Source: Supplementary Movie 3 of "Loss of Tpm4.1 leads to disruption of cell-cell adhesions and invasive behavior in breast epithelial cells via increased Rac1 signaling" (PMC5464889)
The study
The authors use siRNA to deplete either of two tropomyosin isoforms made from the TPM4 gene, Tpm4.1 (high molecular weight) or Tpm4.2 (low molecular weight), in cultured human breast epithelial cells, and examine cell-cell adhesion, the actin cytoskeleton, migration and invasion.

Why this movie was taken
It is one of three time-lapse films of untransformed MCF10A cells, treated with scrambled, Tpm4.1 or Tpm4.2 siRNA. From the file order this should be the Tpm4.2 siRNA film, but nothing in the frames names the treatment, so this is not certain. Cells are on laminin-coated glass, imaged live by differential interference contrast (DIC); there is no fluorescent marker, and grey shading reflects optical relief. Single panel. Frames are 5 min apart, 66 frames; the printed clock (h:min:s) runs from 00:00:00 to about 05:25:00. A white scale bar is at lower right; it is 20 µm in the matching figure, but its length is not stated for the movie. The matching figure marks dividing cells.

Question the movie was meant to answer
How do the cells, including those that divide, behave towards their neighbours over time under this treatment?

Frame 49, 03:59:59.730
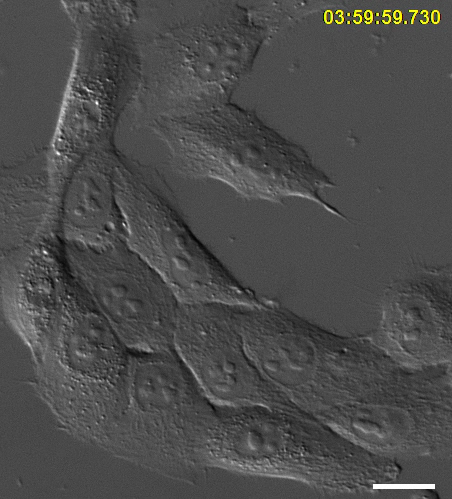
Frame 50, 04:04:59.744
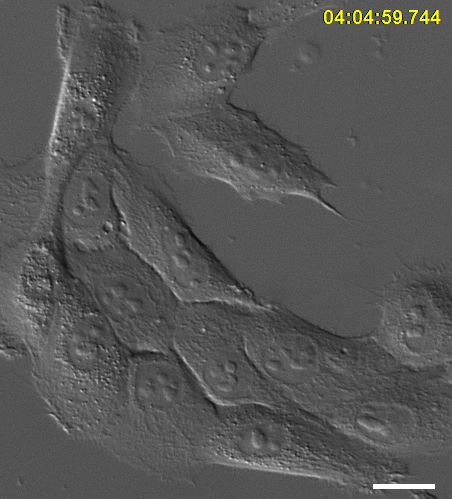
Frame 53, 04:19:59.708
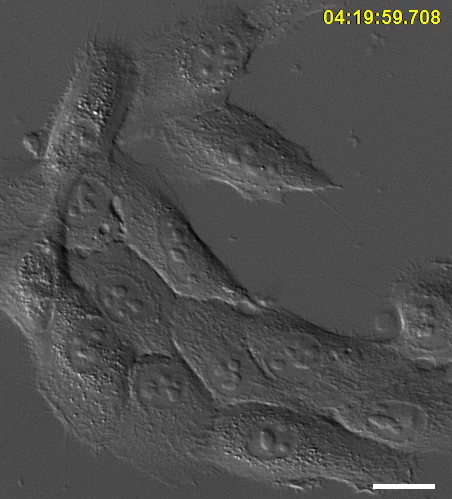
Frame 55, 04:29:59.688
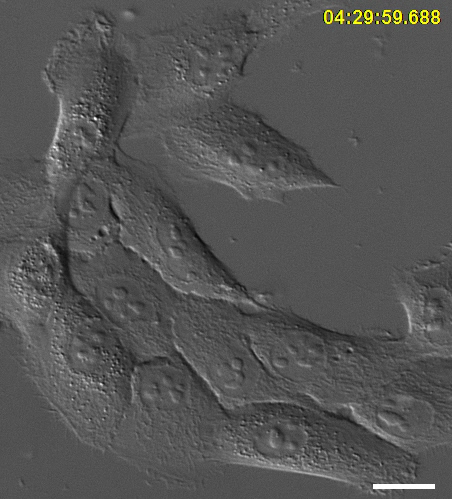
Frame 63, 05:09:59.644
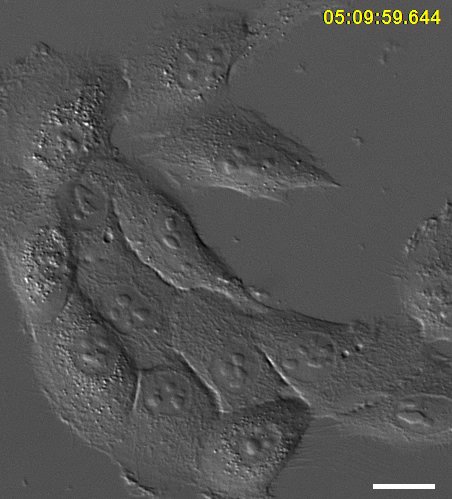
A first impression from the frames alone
Distant marginal cells seem to tighten and relax their free edges together. Seen in frames: at 4:05-4:10 the first newcomer's long side and the lowest cell's free side are both smooth, steep, bright edges. At 4:20-4:25 both are relaxed or ruffled. At 4:30-4:35 both are taut again, and by 4:55 both have lost the edge. The elongated cell's rear is also smoothly concave at 4:25-4:35 and fringed by 4:45. The first two cells do not touch; the whole island lies between them. The notes treat each switch as local. Inference: contractility may be coordinated across the island, by tension passed through junctions, a spreading calcium or ERK/RhoA signal, or a shared disturbance of the medium. Only about two cycles are visible, so chance or a shared focus shift remains plausible.

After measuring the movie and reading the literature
Distant edge cells seem in step by chance
Two cells at opposite ends of one small island of breast epithelial cells tightened and relaxed their free edges at roughly the same times for about an hour, but not in the hour before, and a match this good is expected by chance about one time in three or four when the best of fifteen edge pairs is picked.

A cell's free edge in this film is either thin and ruffling, as when a lamellipodium advances, or smooth and bright, as when it is drawn taut. The first reader saw cells far apart on one island switch together and suggested a tension or signal crossing it.

The test that matters came out against this. The top newcomer (A) and the lowest cell (B) share a state in 8 of 12 frames of the reported hour, but in 3 of 16 frames from 33 to 48, where A cycles and B mostly stays slack. Over 33-66 agreement is no better than shifted controls at any of three thresholds.

The edge states themselves are real. Crops and a ridge filter both show A and B slack near frames 53-54 and taut again by 55-56. One of three switches coincides exactly; the other two are ten minutes apart in opposite order. The third cell stays taut through the joint slack.

How often would chance do this? Taut length correlates at 0.49 in the reported hour (p = 0.20). Signals from different movies reach that in 14-16% of equal windows. I then measured three more edges. Among 15 pairs, the average correlation is about zero. In the reported hour the best pair is not A-B but one that includes a cell detached from the island.

Some results lean the other way. Detrended edge brightness in 33-66 correlates at 0.61, with p = 0.007 and 0.023 before selection, and A-B is the highest of the 15 pairs there. As the best of 15, p is 0.29. Boundary roughness, a weak measure, gives +0.51 over 33-66 but -0.35 in the reported hour. A's edge length follows focus after detrending (0.72) while B's does not.

The best account is chance overlap of separate protrusion-retraction cycles, about 80% likely. That each cycle is local is inference: by eye, ruffles start high on A and are lower in later frames, resembling the perimeter-travelling protrusions in PMC3914813. Force and signalling are untested. The claim covers one pair in one island; weak coupling is not disproved.

The paper uses the film to say that Tpm4.2-depleted colonies are stable. Figure 3B stops at 210 min, before these frames. Figures 2 and 8 and the supplement contain no analysis of edge timing.

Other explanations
1. Weak or intermittent coupling through junctions or a signal. For: uncorrected brightness p values 0.007-0.023, roughness +0.51 in 33-66, joint return at frame 55. Against: 3 of 16 frames agree in 33-48, no fixed order, E out of step, rim R unrelated to A (-0.01) though not to B (0.54) in 49-60. About 10%.
2. Shared disturbance of medium or imaging. For: background brightness rises from 75 to 86 at frame 50; A, B and E all lose their edge by frame 59. Against: 15-pair mean about zero, tiles about zero. About 6%.
3. Shared focus shift. For: A detrended correlates with sharpness, 0.72 in 49-60; B raw -0.52. Against: B detrended 0.0, A raw 0.01; crops show ruffles replacing taut edges. About 4%.

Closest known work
Nearest opened: PMC3914813 (passages). Same: repeated formation and collapse of lamellipodia in single cells, about 10-12 min in epithelial cells, and protrusions travelling along the perimeter. Differs: single cells, shorter period, nothing on two distant cells in an island. Left as new: only the proposed timing match between A and B, which does not survive selection.
PMC7380942 (opened in passages): RhoA/Rac1 oscillations and front-to-rear waves within single MDA-MB-231 cells; a possible cell-autonomous cause, not tested here.
Not opened, abstracts only: PMC4309897 (contractile cables at epithelial gaps), PMC4873241 (collective calcium and contractility in endothelial networks under histamine), PMC12822358 (force coordination in neural crest clusters). The search was limited to five queries.

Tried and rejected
Three-cell synchrony: rejected. Fixed-lag propagation: in 49-60 lag 0 is the highest positive value (0.49), lag -3 is -0.48; order reverses. Field-wide coupling: rejected. Focus: not shared. Sliding 12-frame A-B correlations climb to 0.74 from frame 55 on because both edges stop being taut after 58, a single joint decline and not a cycle.
Limits: edge curvature was not measured as such; roughness was tried instead and is a weak, mixed measure. Boundary kymographs were contaminated by neighbours, so edge velocity was not correlated. The null uses image tiles, not single edges. Rim L is barely detected (0-49 px), and T mainly declines, so pairs with them are weaker evidence. Needed but not possible here: RhoA or calcium reporters, junction disruption, more islands.

